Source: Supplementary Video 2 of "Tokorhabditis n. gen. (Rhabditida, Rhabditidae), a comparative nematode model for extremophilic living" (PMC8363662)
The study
The authors describe a new genus and species of nematode, Tokorhabditis tufae (strain PS8402), from soil at Mono Lake, California, an alkaline, hypersaline and arsenic-rich site. They document its anatomy, life history, reproduction and relationships to other nematodes.

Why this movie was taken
The text cites it in the species description, for dauer juveniles (the dispersal stage). The caption gives only the movie number, so this link is likely but not certain. It is a single transmitted-light view of living worms, with no fluorescent marker and no labels. Worms of several sizes are in view; which are dauers is not marked. For size, the paper measures mounted dauers at about 0.34-0.36 mm long and hermaphrodites at about 0.8-1.1 mm. The strain is normally kept on nematode growth medium agar with E. coli OP50; the surface used here, any treatment, the frame interval and the scale are not stated.

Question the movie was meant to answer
How do the worms, in particular dauer juveniles, behave on the substrate?

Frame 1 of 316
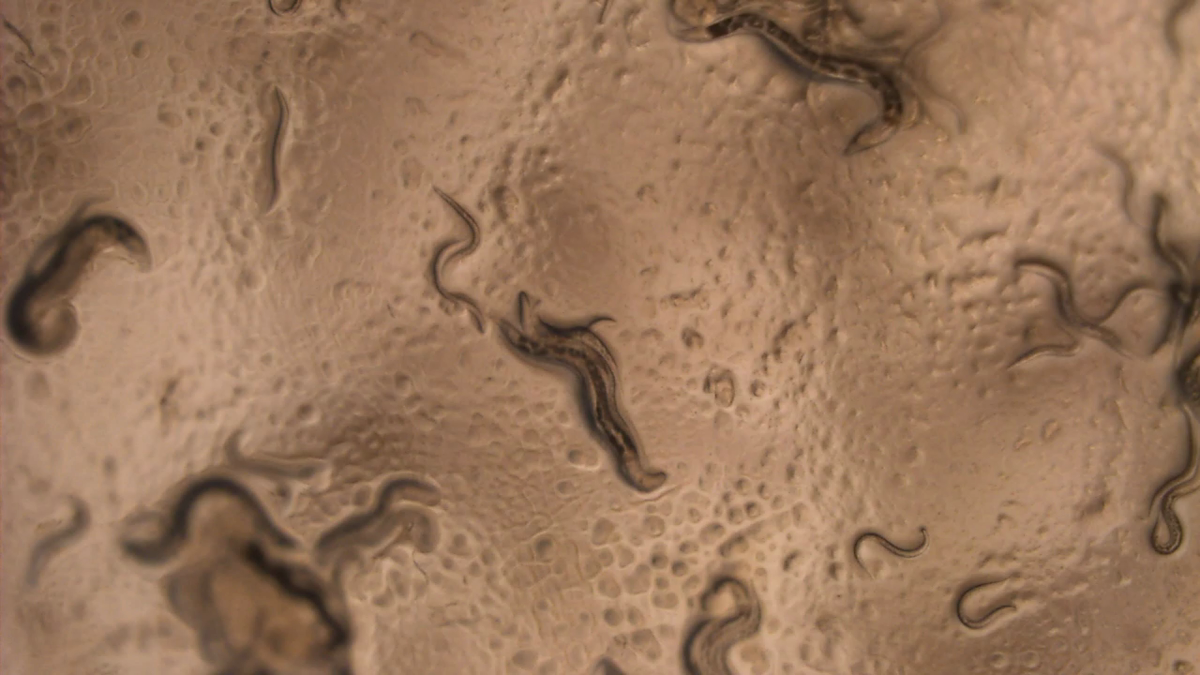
This is a mixed-age population of *Tokorhabditis tufae*, with thick-bodied worms, probably adults or late juveniles, among much thinner juveniles. A nematode has no limbs. Its longitudinal muscles, arranged in dorsal and ventral bands, contract alternately against a pressurised body cavity and elastic cuticle, and motor neurons pass the resulting bends along the body. On a wet surface, the water film presses the worm down and lets those bends grip. In other nematodes, the dauer is a non-feeding, stress-resistant dispersal stage, and dauers of many species nictate, raising the body off the substrate and waving it, which helps them attach to carriers. The movie can show whether any worms here crawl, rest, cluster or lift off.

The population is crowded and active-looking, though one frame cannot prove movement. Several slender worms hold S-shaped or hooked bends typical of crawling, while one near the upper left lies almost straight and may be resting. Thin worms lie against the stout central worm, and others cross in a cluster at the right edge; this could be aggregation or chance contact. The dark material along the larger bodies is probably gut contents and storage granules. Some slender worms are probably dauers, but size alone cannot separate them from other juveniles. Blurred bodies may be raised or simply on uneven ground.

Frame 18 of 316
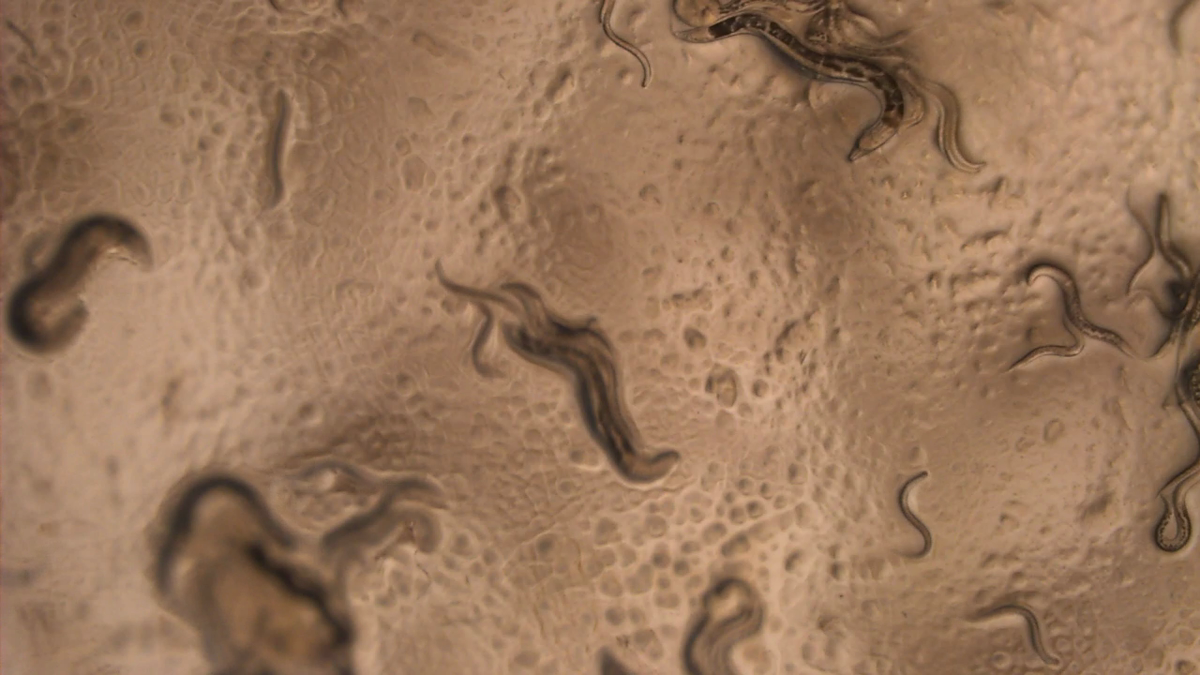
The slender worms are crawling while the stout ones mostly hold their ground, so the earlier impression of activity now has direct support. The thin worm approaching the stout central one proves to be two worms crawling in line, partly overlapped. The leader bends past the stout worm's tapered tip and peels away along its open side, while the follower slips its leading end in among the bodies lying there. The follower advances by about half its length, its trailing end following the curves its body had just occupied. That is efficient undulation: bends stay nearly fixed against the substrate while the body passes through them, the surface film supplying sideways grip. Two small worms on open surface also crawl through their own bends: one swings its leading end round by about a right angle and sets off that way, and the other uncurls and moves off.

Other thin worms emerge at the top and alongside the upper stout worm. The central stout worm only flexes one end, while slender companions stay along its flank, so the contact persists but could still be incidental. The nearly straight worm stays put, consistent with rest. No clear nictation is visible; focus shifted, so blur alone cannot show lifting.

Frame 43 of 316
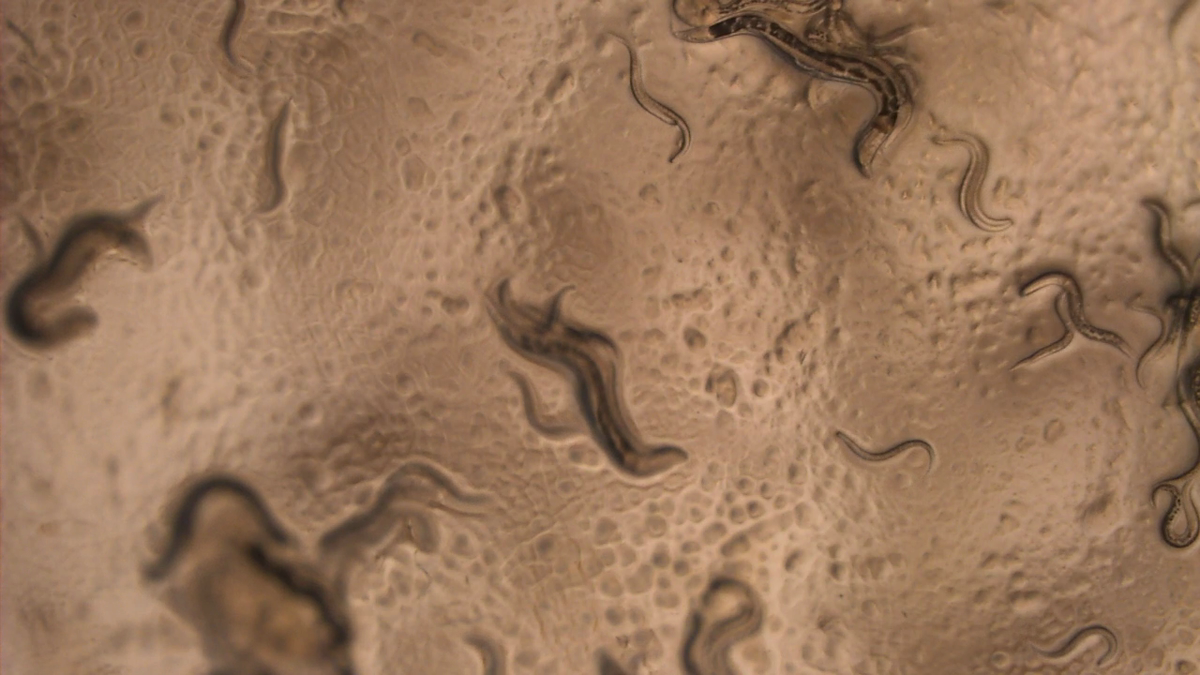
The slender worms keep exploring while the stout bodies stay anchored. One small juvenile on the open surface makes a clear turn: its leading end curls over, and the rest of the body follows through that bend until it points about a right angle from its previous course. Turning probably comes from a deep bend by the anterior muscles, which the posterior then copies.

Contacts are forming as well as breaking. A slender worm, or possibly two aligned, crawls clear of the upper stout worm. The worm that peeled away beside the central stout worm instead crawls along it and runs its leading end into that worm's flank. At the left stout worm one juvenile slides in against the flank, only its trailing end still showing, while another's tip pokes out farther along; a thin tip also projects from the central group. This species bears live young (PMC10325857), so some could be offspring, but no birth is visible. The upper stout worm and the hooked worm near the right cluster only flex an end. The nearly straight worm bends slightly, so it is quiescent rather than inert. No sustained raised waving is evident.

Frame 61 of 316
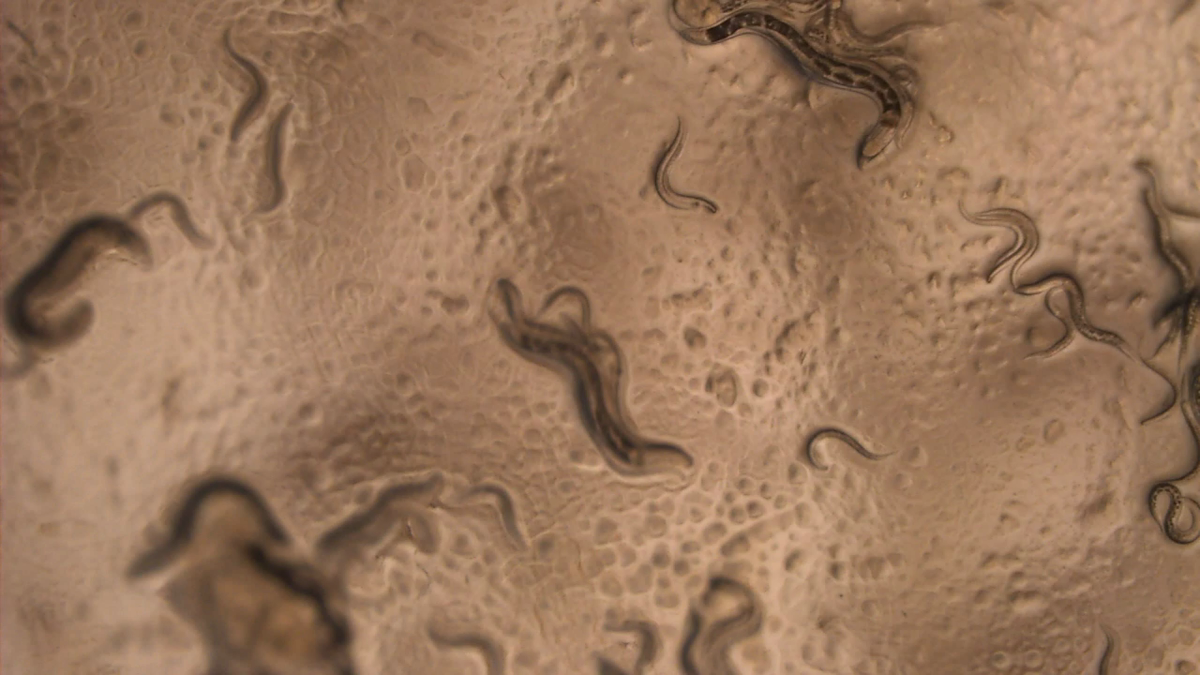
The slender worms are travelling along and beneath one another as well as across open surface, probably because the shared water film draws touching bodies together. The body beside the upper stout worm, earlier possibly one or two, proves to be at least a pair: worms crawl side by side and their leading ends fork as they near the hooked worm. Parting there may reflect a touch response, though each could simply have bent differently.

Contact is also being extended: the worm whose leading end met the central worm's flank slides out of sight against or beneath it, while another loops out from the opposite side and folds back. At the left stout worm, the projecting tip lengthens into a juvenile that crawls outward, which shows that such tips are juveniles passing along or beneath the larger body, but does not show birth.

Elsewhere, one small worm crawls forward and curls its leading end into a new turn. The nearly straight worm stays still as another crawls up beside it. The looping gives no clear evidence of nictation.

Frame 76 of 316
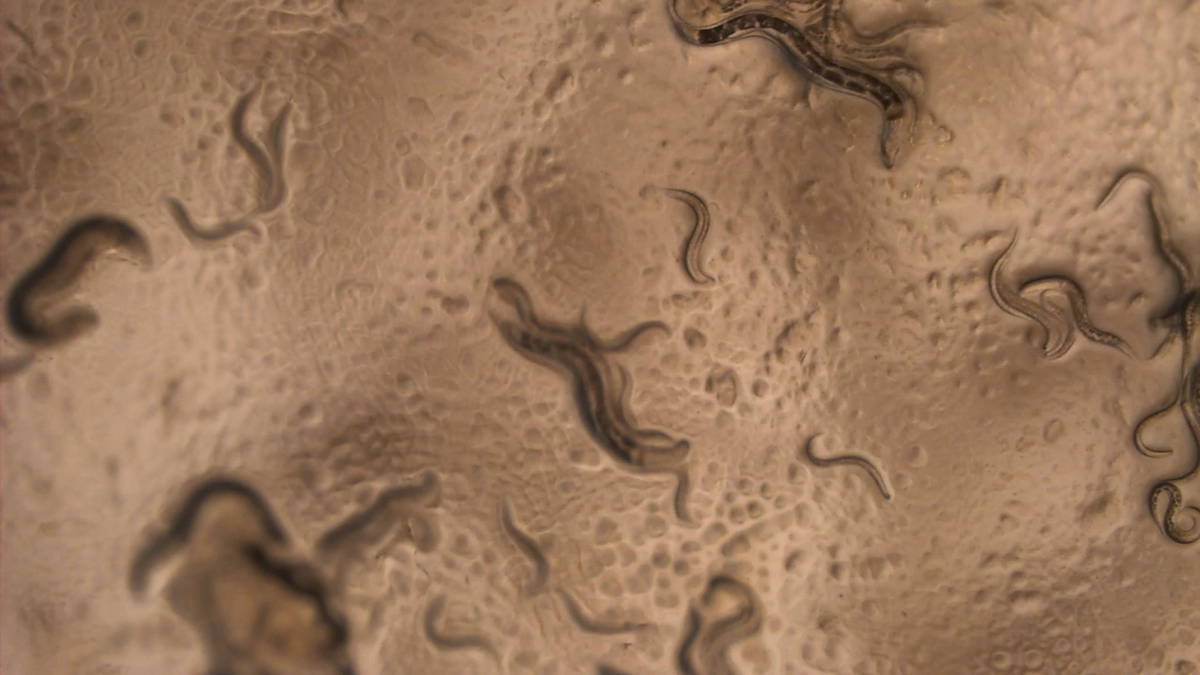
One slender juvenile now reverses course completely. The small worm near the lower end of the central adult-sized worm curls its leading end back past its own tail, draws the rest of its body through that bend and crawls off almost opposite to its original heading. This resembles the omega turn of *C. elegans*, where strong one-sided contraction reorients the worm. The slender form on the central worm's other side, which looks wide and shows two slightly staggered front tips, is probably two worms flank to flank; they bend their leading ends together one way and then the other as they crawl on.

The paired worms realign after their brief fork and slide together around the hooked worm, so the fork now looks more like a passing difference in bending than a lasting touch response. The folded juvenile beside the central worm unfurls outward, while another slender end emerges near that worm's lower tip.

The nearly straight worm stays in place although one worm slides alongside and another reaches its lower end, suggesting sustained quiescence. A worm at the right cluster arches its free end over, but sustained raised waving is not evident.

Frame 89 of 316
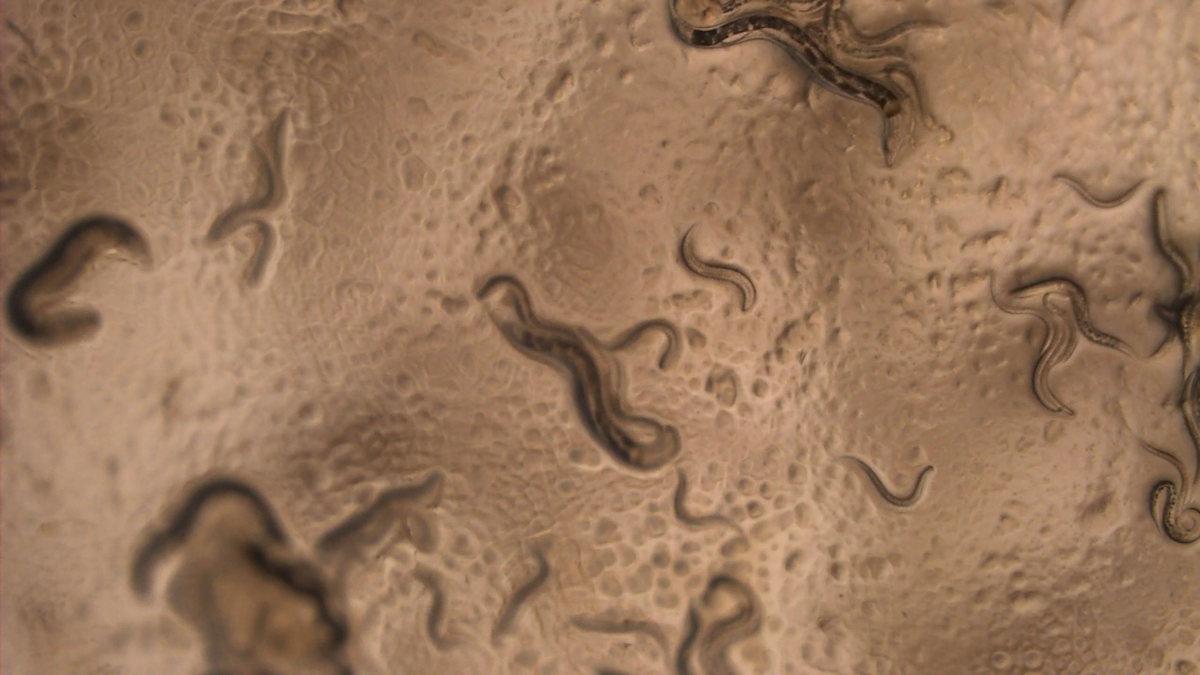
The juveniles are dispersing from contacts singly and in pairs, so the contacts look increasingly transient. At the right cluster, the arched free end belongs to a slender worm that slides clear and crawls off, so the arch was part of its departure rather than raised waving. Another small worm pulls free of the central stout worm's lower end.

The probable pair near the central worm is now clearly two: their front ends swing out into a wide fork, then close up again as both bend the same way. The group at the hooked worm likewise slides on past it as a unit. Capillary attraction probably holds such bodies together; in *C. elegans*, physical contact alone can align neighbours' undulations.

The worm that reversed course crawls onward, its leading end bending to the other side as its next half-wave forms. The nearly straight worm stays put while others slide past it. The stout worms remain anchored, and there is still no clear nictation.

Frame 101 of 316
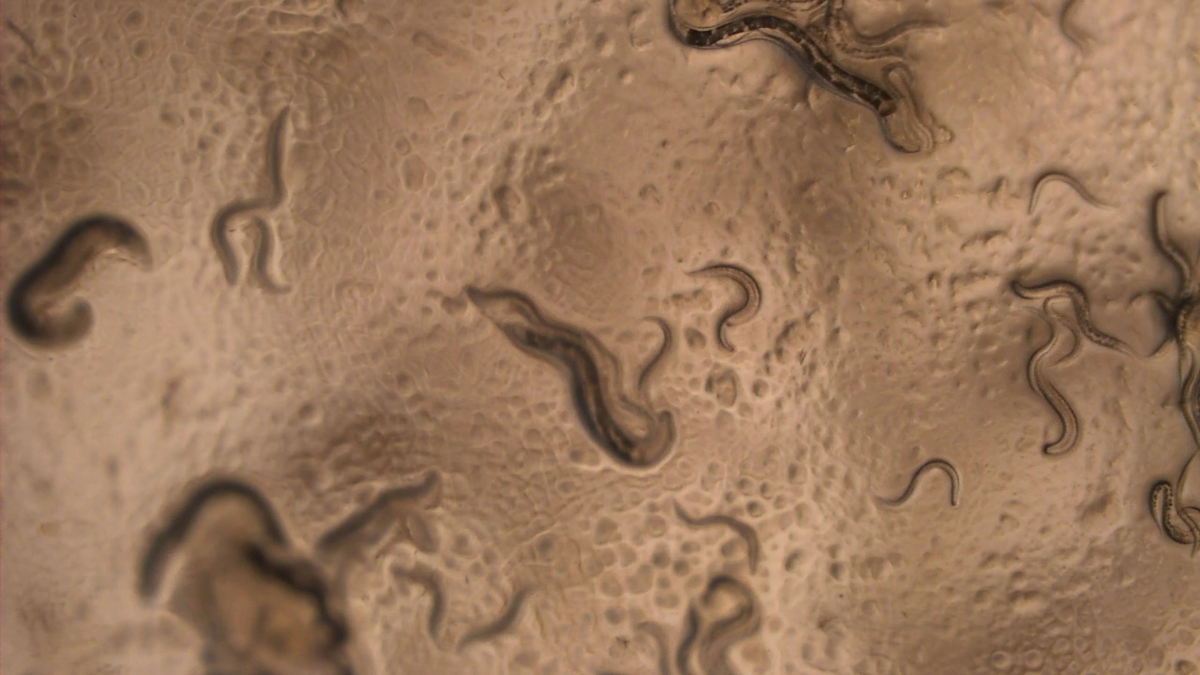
One slender juvenile completes a U-turn beside the central stout worm and returns to it. Its leading end curls back while its trailing end still lies along the stout flank; the tail then slips free, and the body follows the bend until the leading end meets the stout worm's curled lower end. Contact is therefore lost and regained within one turn. Attraction could explain this, but so could a turn made in a crowded film.

Elsewhere, the worm that reversed course keeps advancing as its leading end bends to each side in turn, consistent with alternating dorsal and ventral contraction. The pair beside the central worm stays together through a tighter hook. Below the hooked worm, the other group slides almost clear, and the juvenile that left the central worm's lower end crawls farther away.

The nearly straight worm stays put as neighbours move past its lower end. The stout bodies only flex their ends, and no sustained raised waving is evident.

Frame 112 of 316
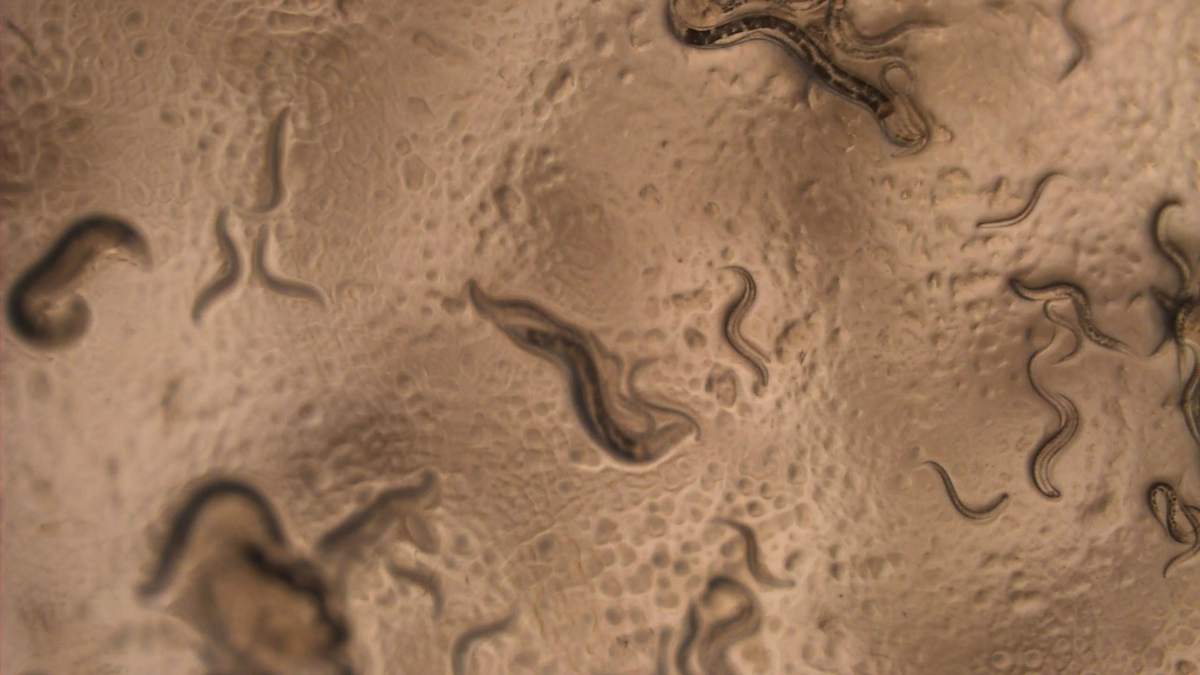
The juveniles are still crawling by nearly slip-free undulation, shown most cleanly by the small worm that earlier reversed course. Its crest stays almost fixed on the surface while the body passes through it, until the tail reaches that point; meanwhile the leading end bends the opposite way to start the next half-wave. Sideways resistance in the film or surface probably provides this grip. The worm that left the right cluster likewise keeps crawling forward through a nearly stationary bend.

The pair beside the central worm opens its hook and advances as an S, with slightly staggered tips. The returned juvenile is drawn in along the central worm's lower end, so this contact continues. In contrast, two neighbours below the nearly straight worm part and crawl off in diverging directions, while it stays quiescent. The group below the hooked worm advances, with a single slender worm trailing behind its wider front and still beside the hooked worm. No sustained raised waving appears.

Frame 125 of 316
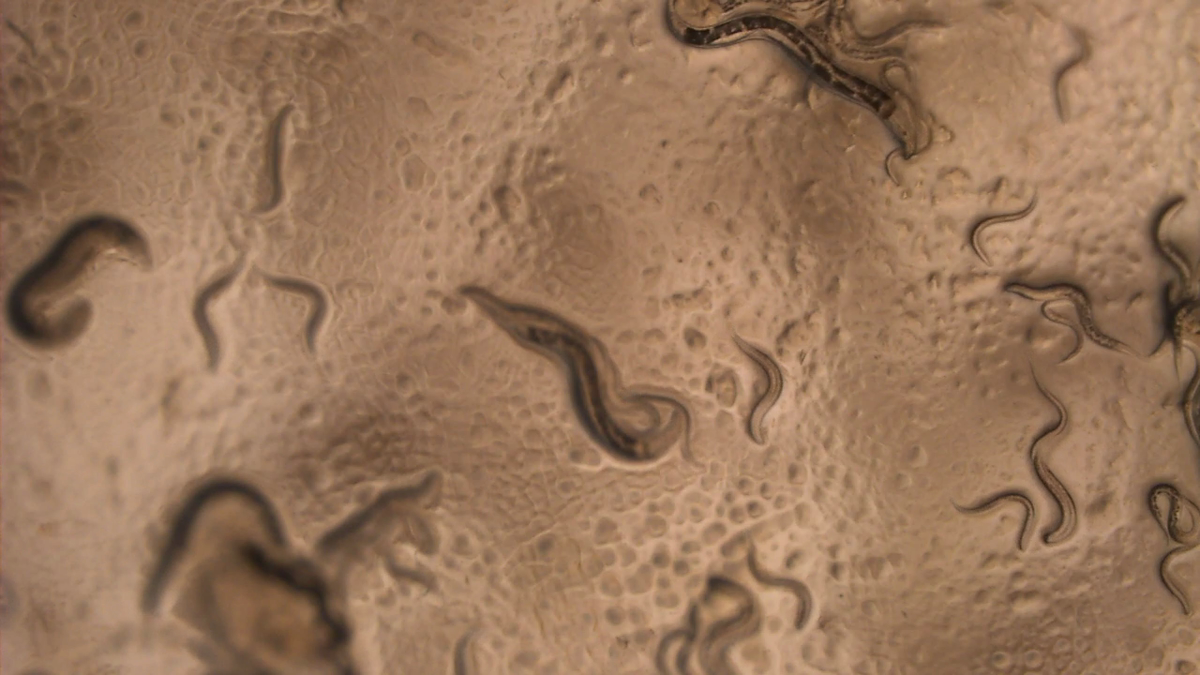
The juveniles keep crawling forward, and some paths that looked separate are now converging. The group below the hooked worm finally slides clear of it as at least three worms: two lie flank to flank in front, with staggered tips, and a third follows through the curves they have already made, its leading end overlapping their tails. The worm that earlier reversed course advances toward this group, then bends its leading end sharply until it lies almost alongside theirs. Attraction or touch-guided steering could produce this, but so could the next ordinary half-wave, and no clear contact has been made.

The two neighbours below the nearly straight worm continue to separate, their mid-bodies drawing from about half to about one body length apart even as both bend the same way, so nearness alone does not hold them together. The pair beside the central worm moves on as one compact body, its leading end swinging to the opposite side. The returned juvenile stays looped against the central worm's lower end, and a slender tip emerges from the upper stout worm's end, probably another hidden juvenile. The nearly straight worm remains quiescent, and there is no clear nictation.

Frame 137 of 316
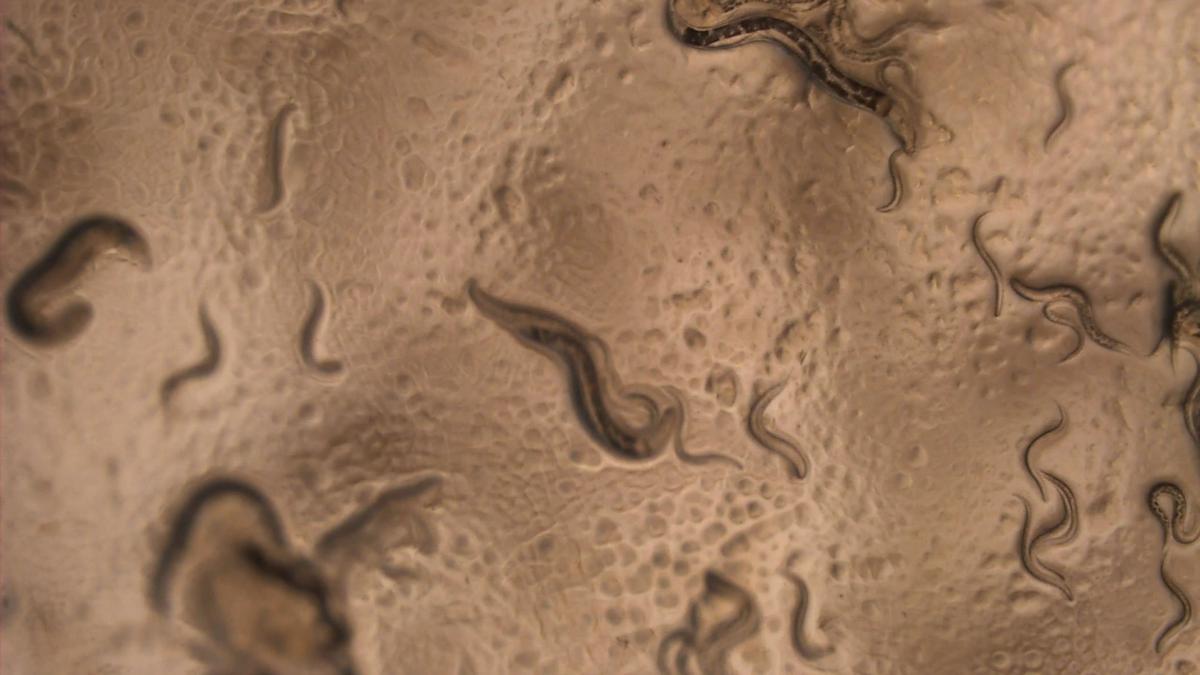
The juveniles are now making the contact that was only approaching before. The front pair of the group below the hooked worm curls its leading ends into the flank of the worm that earlier reversed course. That worm keeps sliding past with its bends intact, so touch triggers no visible reversal, and capillary attraction or crossing paths would be enough to explain the meeting.

The third worm now separates visibly from the pair's tails but still follows through their curves, perhaps along a groove in the film. Near the right cluster, a slender worm runs up to the hooked worm's tip, then passes it and keeps going.

The slender tip at the upper stout worm's end lengthens into an S-shaped body, supporting a hidden juvenile crawling out along that worm's gut-free end, probably its head; birth cannot be judged. The juvenile looped at the central worm's lower end likewise extends outward. The nearly straight worm flexes only slightly at one end, and no raised waving appears.

